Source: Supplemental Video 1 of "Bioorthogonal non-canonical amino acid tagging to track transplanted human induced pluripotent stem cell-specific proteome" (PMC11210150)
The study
The authors make a human induced pluripotent stem cell (hiPSC) line carrying a mutant mouse methionyl-tRNA synthetase (L274G) and mCherry, so that new proteins of these cells can be tagged with the amino acid azidonorleucine. They compare it with the unmodified parent line (WT, CYS0105, reprogrammed from cardiac fibroblasts), including after differentiation into cardiomyocytes.

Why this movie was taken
It belongs to the basic description of the cardiomyocyte cultures (Fig. 4A). By file order it should show WT hiPSC-derived cells, with the L274G line in the second video; the file caption does not confirm this. The cells were differentiated with CHIR99021 and then IWP-4; the paper assesses cultures within 13 days of differentiation. Single panel, live culture, apparently transmitted light (phase-contrast-like), with no fluorescent marker evident; the colours do not report a label. The red clock runs from 00:00:00 to 00:00:29, read here as seconds. No scale is given. The dark rounded areas are not identified by the paper.

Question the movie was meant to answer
How does the differentiated culture look and behave over time, and does any behaviour differ across the field?

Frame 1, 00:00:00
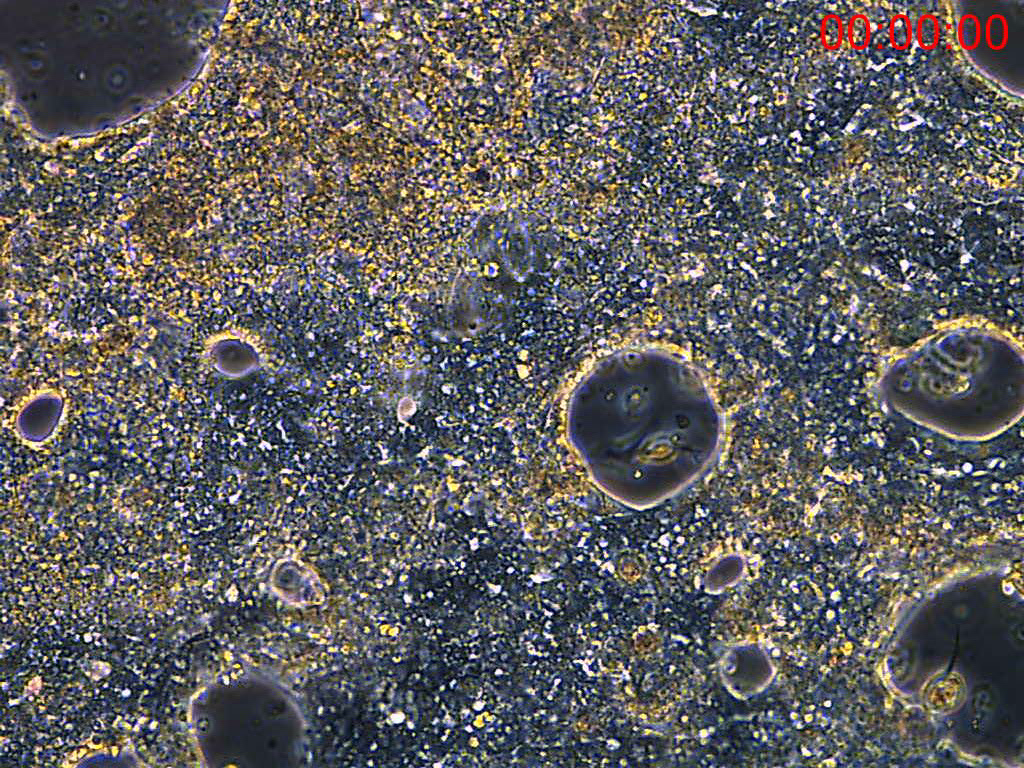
The culture is a dense sheet of hiPSC derivatives, probably the unmodified parent line, pushed toward heart muscle by two timed Wnt signals. CHIR99021 inhibits GSK3 and switches Wnt signalling on, driving cells into mesoderm; IWP-4 then blocks Wnt secretion, which favours cardiac fate. In other hiPSC cultures, the resulting immature cardiomyocytes begin firing on their own within about one to two weeks. Each action potential lets in calcium, the sarcoplasmic reticulum adds more, and sarcomeres shorten; gap junctions pass the excitation on, so coupled cells beat together. Non-cardiac cells usually remain among them and can be dragged passively. The movie can therefore test whether this sheet contracts, how regularly, and whether all regions move alike.

At this instant the cells are packed so tightly, probably in several layers, that single outlines are lost in refractile granular texture, and thickness seems to vary across the sheet. Rounded, smooth-edged dark areas interrupt it. They are probably cell-poor gaps held open by tension in the surrounding tissue, with a few rounded bodies or debris inside the larger ones, although fluid-filled cavities remain possible. One still frame cannot show beating or identify cardiomyocytes; displacement of the gap rims and nearby granules will be the evidence.

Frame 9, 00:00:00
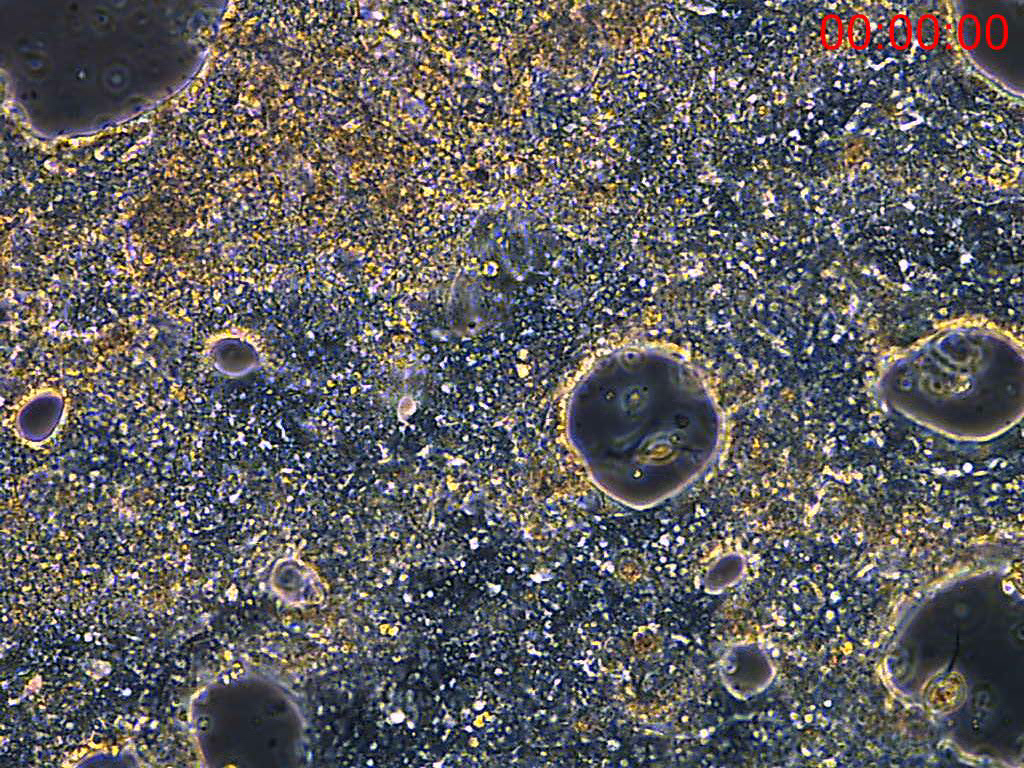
The sheet is already being drawn gently toward the upper edge, though nothing in view is clearly shortening yet. The thicker tissue nearest that edge has crept about 1–2 pixels, the small left gap a little under one, and the lower right corner almost nothing. The shift is graded and coherent over the field, so it is tissue deformation rather than compression noise or stage drift. Its smallness explains why the rims of the gaps and the bodies inside them seem to hold still by eye.

Neighbouring patches keep nearly constant spacing, and the upper right tissue is stretched slightly, by about 1%. That is what passive towing would look like, so muscle beyond the upper edge has probably begun to contract first and is pulling on cells here that are still relaxed. Slow elastic recovery from an earlier beat could also contribute. Without a calcium or voltage signal, and with the source outside the view, these cannot be separated.

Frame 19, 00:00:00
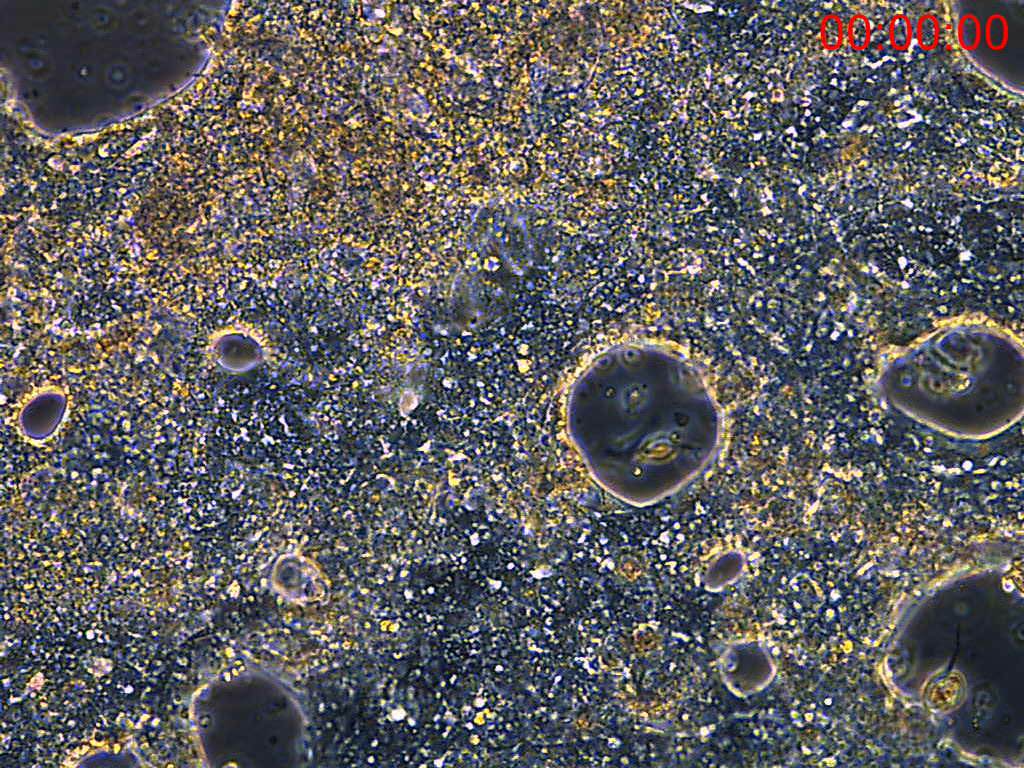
The sheet now contracts in earnest, and the shortening appears first in the thicker tissue near the upper edge. Cells on either side converge there: tissue on the left moves up and inward, tissue on the right moves up and the other way, and the upper middle loses about 2–3% of its area. The small left gap and the refractile body are carried some 4–5 pixels in this step, the small gaps on the right about half as far. Stage drift would carry everything equally.

Probably action potentials have raised cytosolic calcium in coupled cardiomyocytes here, and their shortening sarcomeres drag neighbours through cell junctions and matrix. The small left gap narrows by about a tenth and so looks slightly rounder, as expected if tissue is squeezed across it.

The field is not in step. By the end of the interval the uppermost tissue has passed its peak and is turning back, while the lower tissue is still being pulled upward. Moving tissue need not itself be contracting, and a full return and a repeat are still needed to establish a beat.

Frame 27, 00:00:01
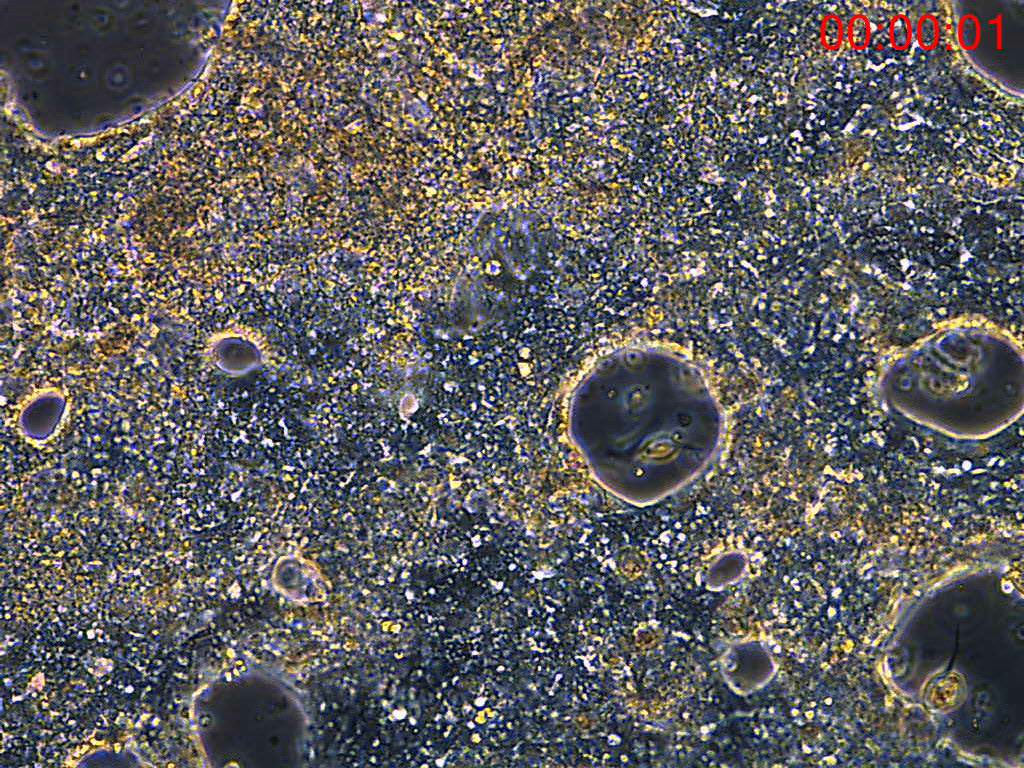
The sheet relaxes from the top down. The mid-field reaches its furthest point just after this interval opens, then the small left gap and the refractile body give back more than half of their displacement, and the small gap widens again. The uppermost tissue is almost back at rest by the end. The lower tissue does the reverse: it goes on being pulled upward for about another tenth of a second, and the gaps at the lower edge end about where they started, having risen and only begun to fall.

As the upper tissue re-lengthens, the areas farther left, right and below lose about 1% of their area, so shortening seems to pass outward from the upper middle. This order fits excitation reaching upper cells first, with SERCA and the sodium–calcium exchanger clearing their calcium first. It could also be partly mechanical, as released tension lets stretched neighbours recoil.

The reversal within about a second fits a muscle twitch and argues against drift or slow crawling. The right side moves about half as far as the left centre; it could hold fewer cardiomyocytes, be weakly coupled, or be stiffer or farther from the source.

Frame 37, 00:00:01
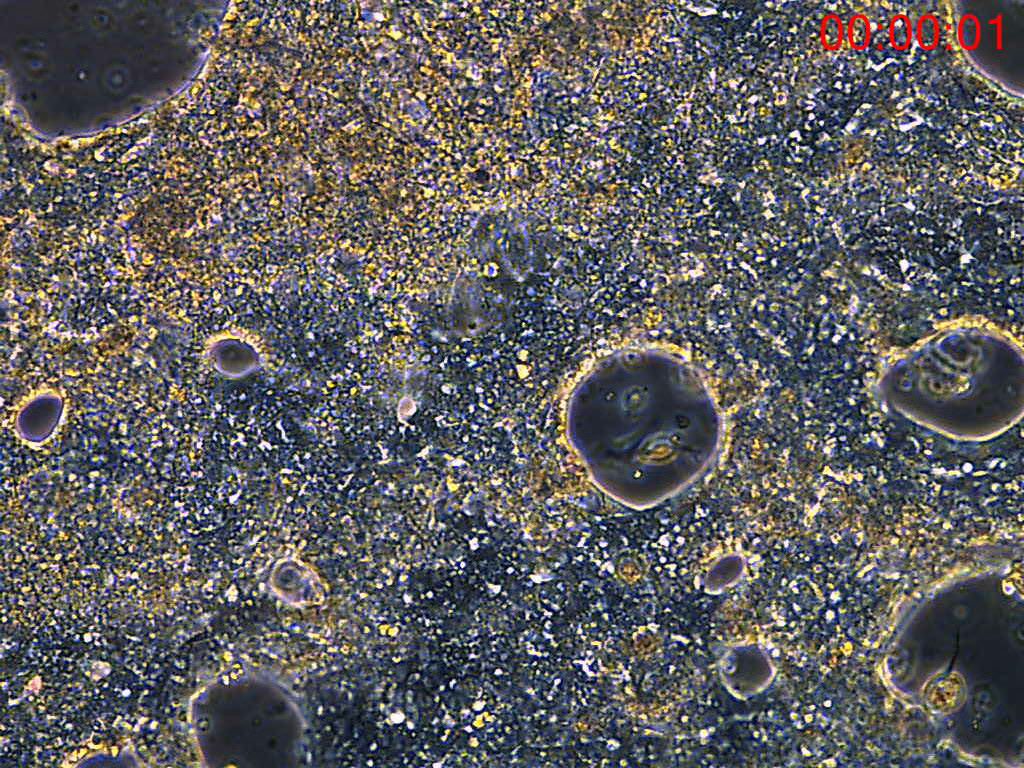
Relaxation now completes in the lower part of the sheet. The tissue at the lower edge falls back about 3–4 pixels, more than anywhere else, because it was the last to be pulled. The small left gap and the refractile body finish with some 2–3 pixels of movement down and toward the left edge. The small right-hand gaps return by about 2 pixels. The lower field comes back as briskly as it was pulled up, with no long tail.

Most cross-bridges have probably detached across the view, and the stretched matrix and passive cells have recoiled. The patches regain their starting area to within about half a percent, so no sustained shortening remains.

The uppermost tissue does not stay still. It reaches its lowest point partway through and by the end is creeping back toward the upper edge, while the lower tissue is only just arriving at rest. One contraction–relaxation cycle is complete, and another pull may be starting beyond the upper edge; its rhythm remains untested until a second full twitch follows.

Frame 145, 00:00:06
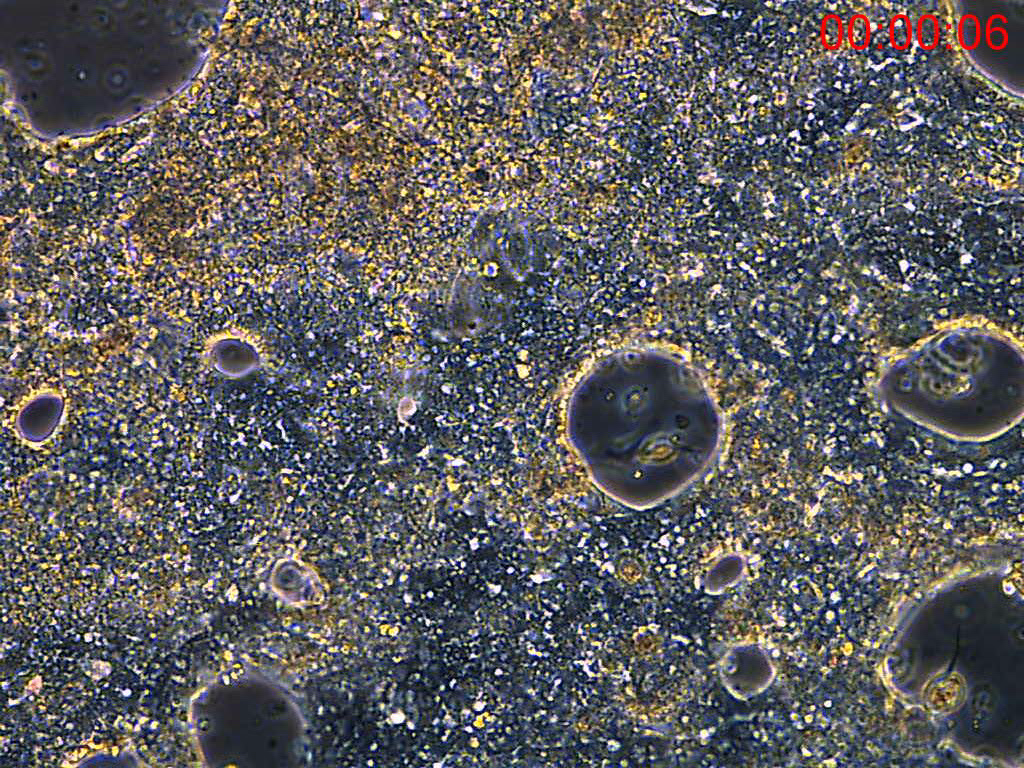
The sheet is beating repeatedly: three more twitches follow the first, spaced about 1.5 seconds apart. In each, the small left gap and refractile bodies creep, then move sharply toward the upper edge and inward, and return. The return is not the slow part. The whole pull, slow creep included, takes about 0.65 seconds at the small gap, and the return about 0.45. Right-hand tissue again moves roughly half as far as the left centre, so the gradient is probably a stable feature of the tissue, such as muscle distribution, stiffness or distance from the force source.

Immature hiPSC cardiomyocytes typically lack strong inward-rectifier potassium current, so HCN current and spontaneous calcium release can bring them back to threshold without a nerve or stimulus. That probably renews each beat here, though the pacemaking site is not visible. The uppermost tissue leads every time, which suggests the excitation enters from that side.

The gaps and bodies return to almost the same positions and shapes, so the tissue recovers elastically, with no visible tearing or lasting rearrangement.

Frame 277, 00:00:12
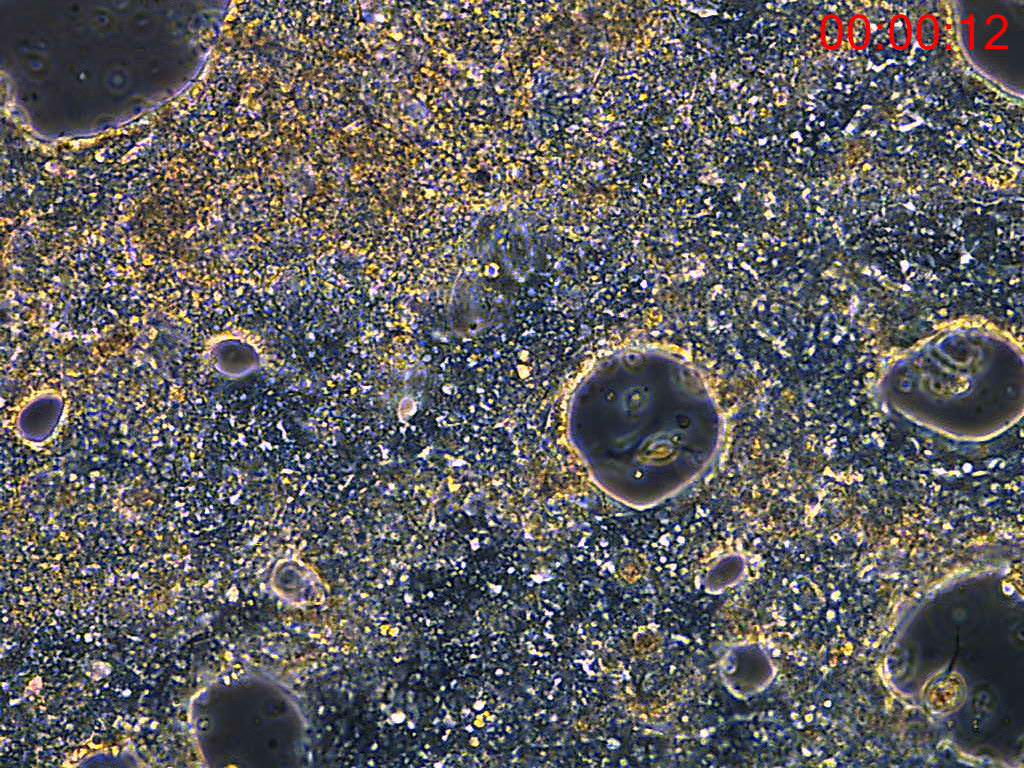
The sheet keeps beating with the same mechanical pattern, and about six seconds of further activity leave no lasting change in its architecture. Four more twitches occur, again 1.5–1.6 seconds apart, or roughly 39 beats per minute. In each, the small left gap is drawn slowly, then quickly, toward the upper edge, narrows by about a tenth, then widens as it returns. The right-hand gaps follow with about half the travel.

The slow creep before each fast pull belongs to the cycle, so the tissue has scarcely any flat resting phase. Little area is lost during the creep, and the shortening comes with the fast pull. The creep is probably passive towing by muscle beyond the upper edge that fires earlier, or slow elastic recovery between beats. The fast pull fits calcium release in local cardiomyocytes, and the return fits calcium removal, cross-bridge detachment and recoil, though neither voltage nor calcium is visible.

The matching direction and spacing suggest excitation takes the same route each time. Gap rims and resting shapes are preserved, so junctions and matrix withstand the repeated load. No beat is missed or added in this interval.

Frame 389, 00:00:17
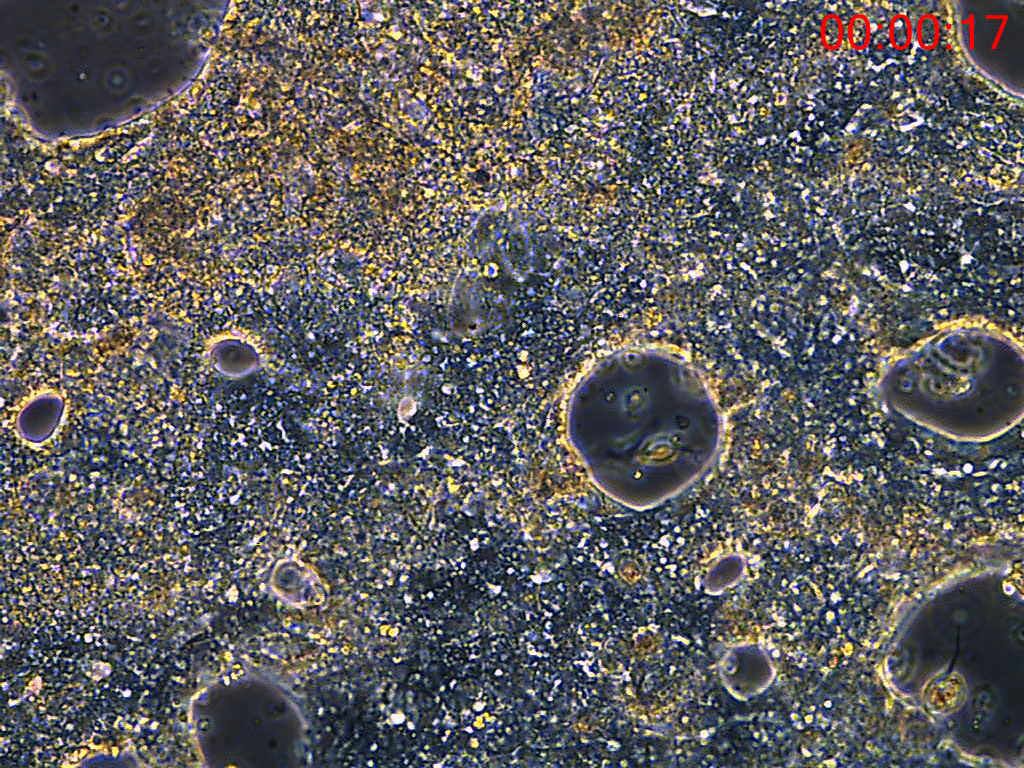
The sheet keeps up its spontaneous beat, with no visible sign of fatigue or contracture. Three more twitches follow at about 1.6-second spacing. The small left gap and the refractile bodies travel as far as before, and the right-hand gaps again move about half as much.

The new information is that resting state is conserved: near-resting gap outlines closely match those five seconds earlier, and the resting area of the central gap differs by only about 1%. If calcium were accumulating from beat to beat, residual cross-bridge tension would be expected to hold the tissue progressively short. Instead, SERCA and sodium–calcium exchange probably clear enough calcium between beats, and ATP supply probably keeps pace with pumping and cross-bridge cycling. Calcium and metabolism are not measured here, however.

The beats so far, spread over about 17 seconds, support a steady rhythm and a stable pattern of force transmission. They still cannot show whether the less mobile right side contains non-contracting cells or firmly anchored cardiomyocytes.

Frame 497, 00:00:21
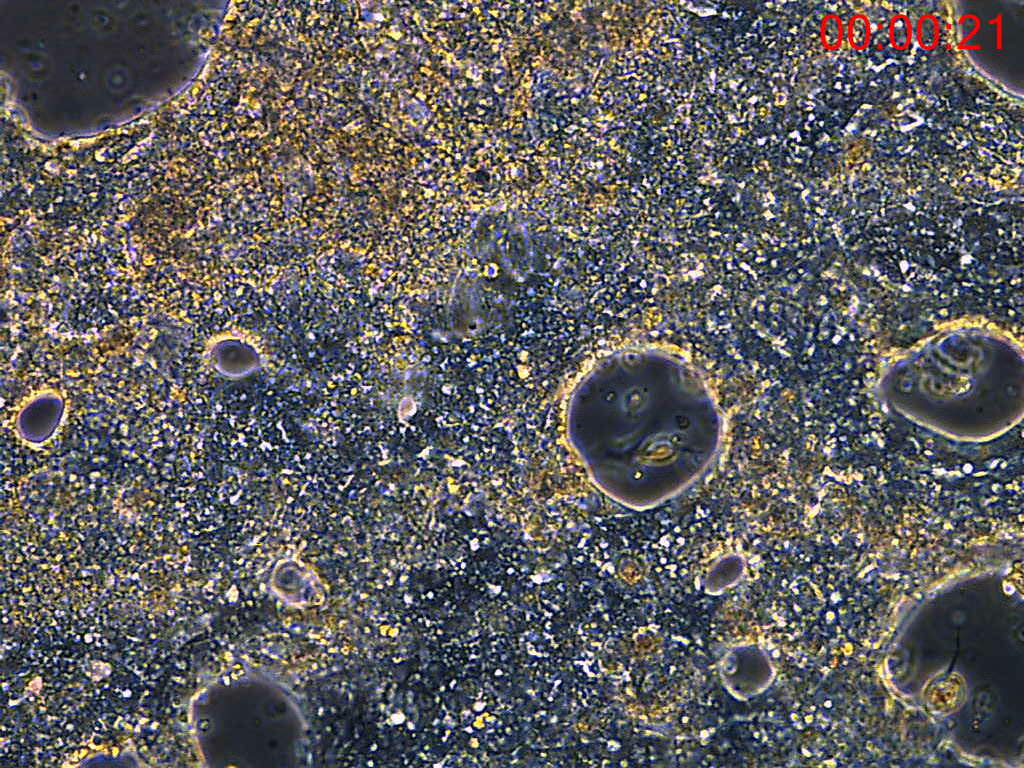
The contraction crosses the sheet as a wave, repeated in each of the three beats here. Tissue at the upper edge reaches its furthest point first, the small left gap and refractile body follow, and the lower edge comes last, about 0.3 seconds after the top. Relaxation runs in the same order. Movement is therefore not simultaneous, even within the left half, while left and right at mid-height are nearly in step, less than about 0.1 seconds apart.

In a human embryonic stem cell-derived monolayer, excitation spread at about 35 millimetres per second at day 18 and faster later (PMC5339708). At that speed a field a millimetre or two wide would be crossed in under 0.1 seconds. There is no scale here, but this wave probably travels more slowly. Conduction may be slow in young, gap-interrupted tissue, or mechanical delay may add to it, as lower cells are first tugged and then shorten. Motion need not trace excitation: in hiPSC-cardiomyocyte sheets beating spontaneously, the electrical signal spread in one direction while contraction started at several sites (PMC7511828).

The order suggests a source beyond the upper edge, but cannot prove a pacemaker there. Resting gap outlines still match those four seconds earlier, with no tearing or remodelling.

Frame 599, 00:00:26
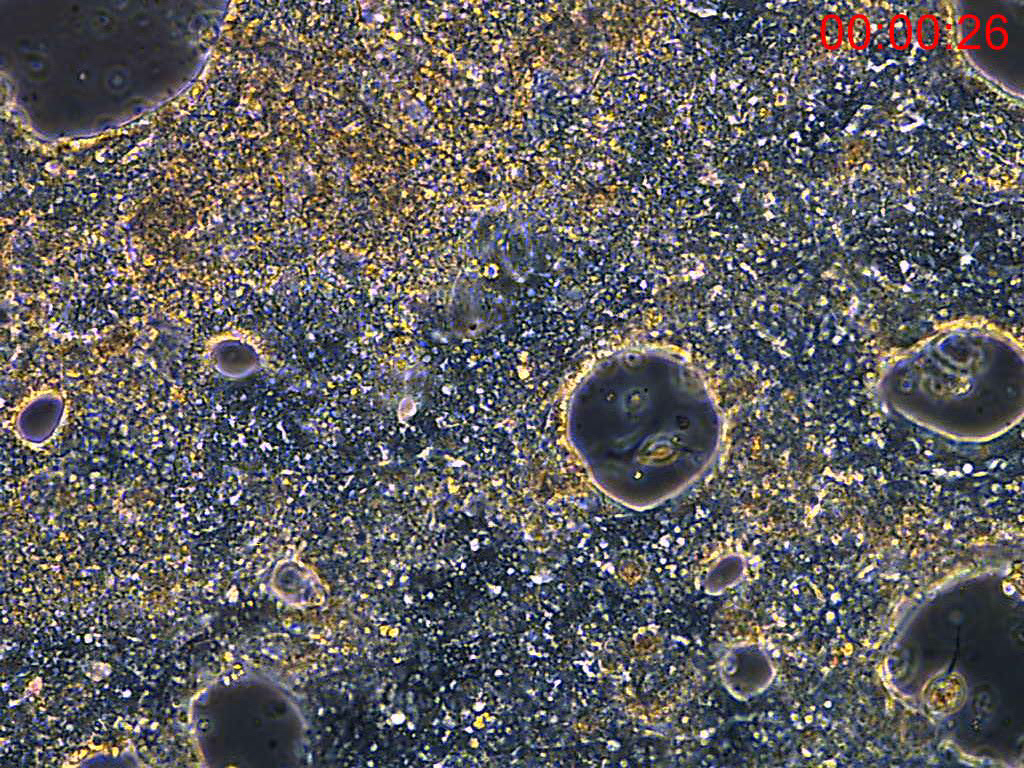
The sheet is still beating as separate twitches, and about five seconds of further activity leave its architecture unchanged. Three more beats come about 1.5–1.6 seconds apart. In each, tissue around the small left gap is pulled toward the upper edge and slightly inward, then returns at least as fast as it was drawn up. The gap's resting outline matches that at 21 seconds, and the right-hand gaps again move about half as far.

The new point is that every twitch here relaxes without a visible second twitch on its falling phase. In cardiomyocytes, the long action potential keeps sodium channels largely inactivated during most of the contraction, which prevents twitches from fusing into tetanus. That probably operates here too, with calcium cleared before the next pacemaker depolarization. An extra twitch could have suggested an afterdepolarization; none is seen, but small electrical events would be invisible in a movie that shows only motion.

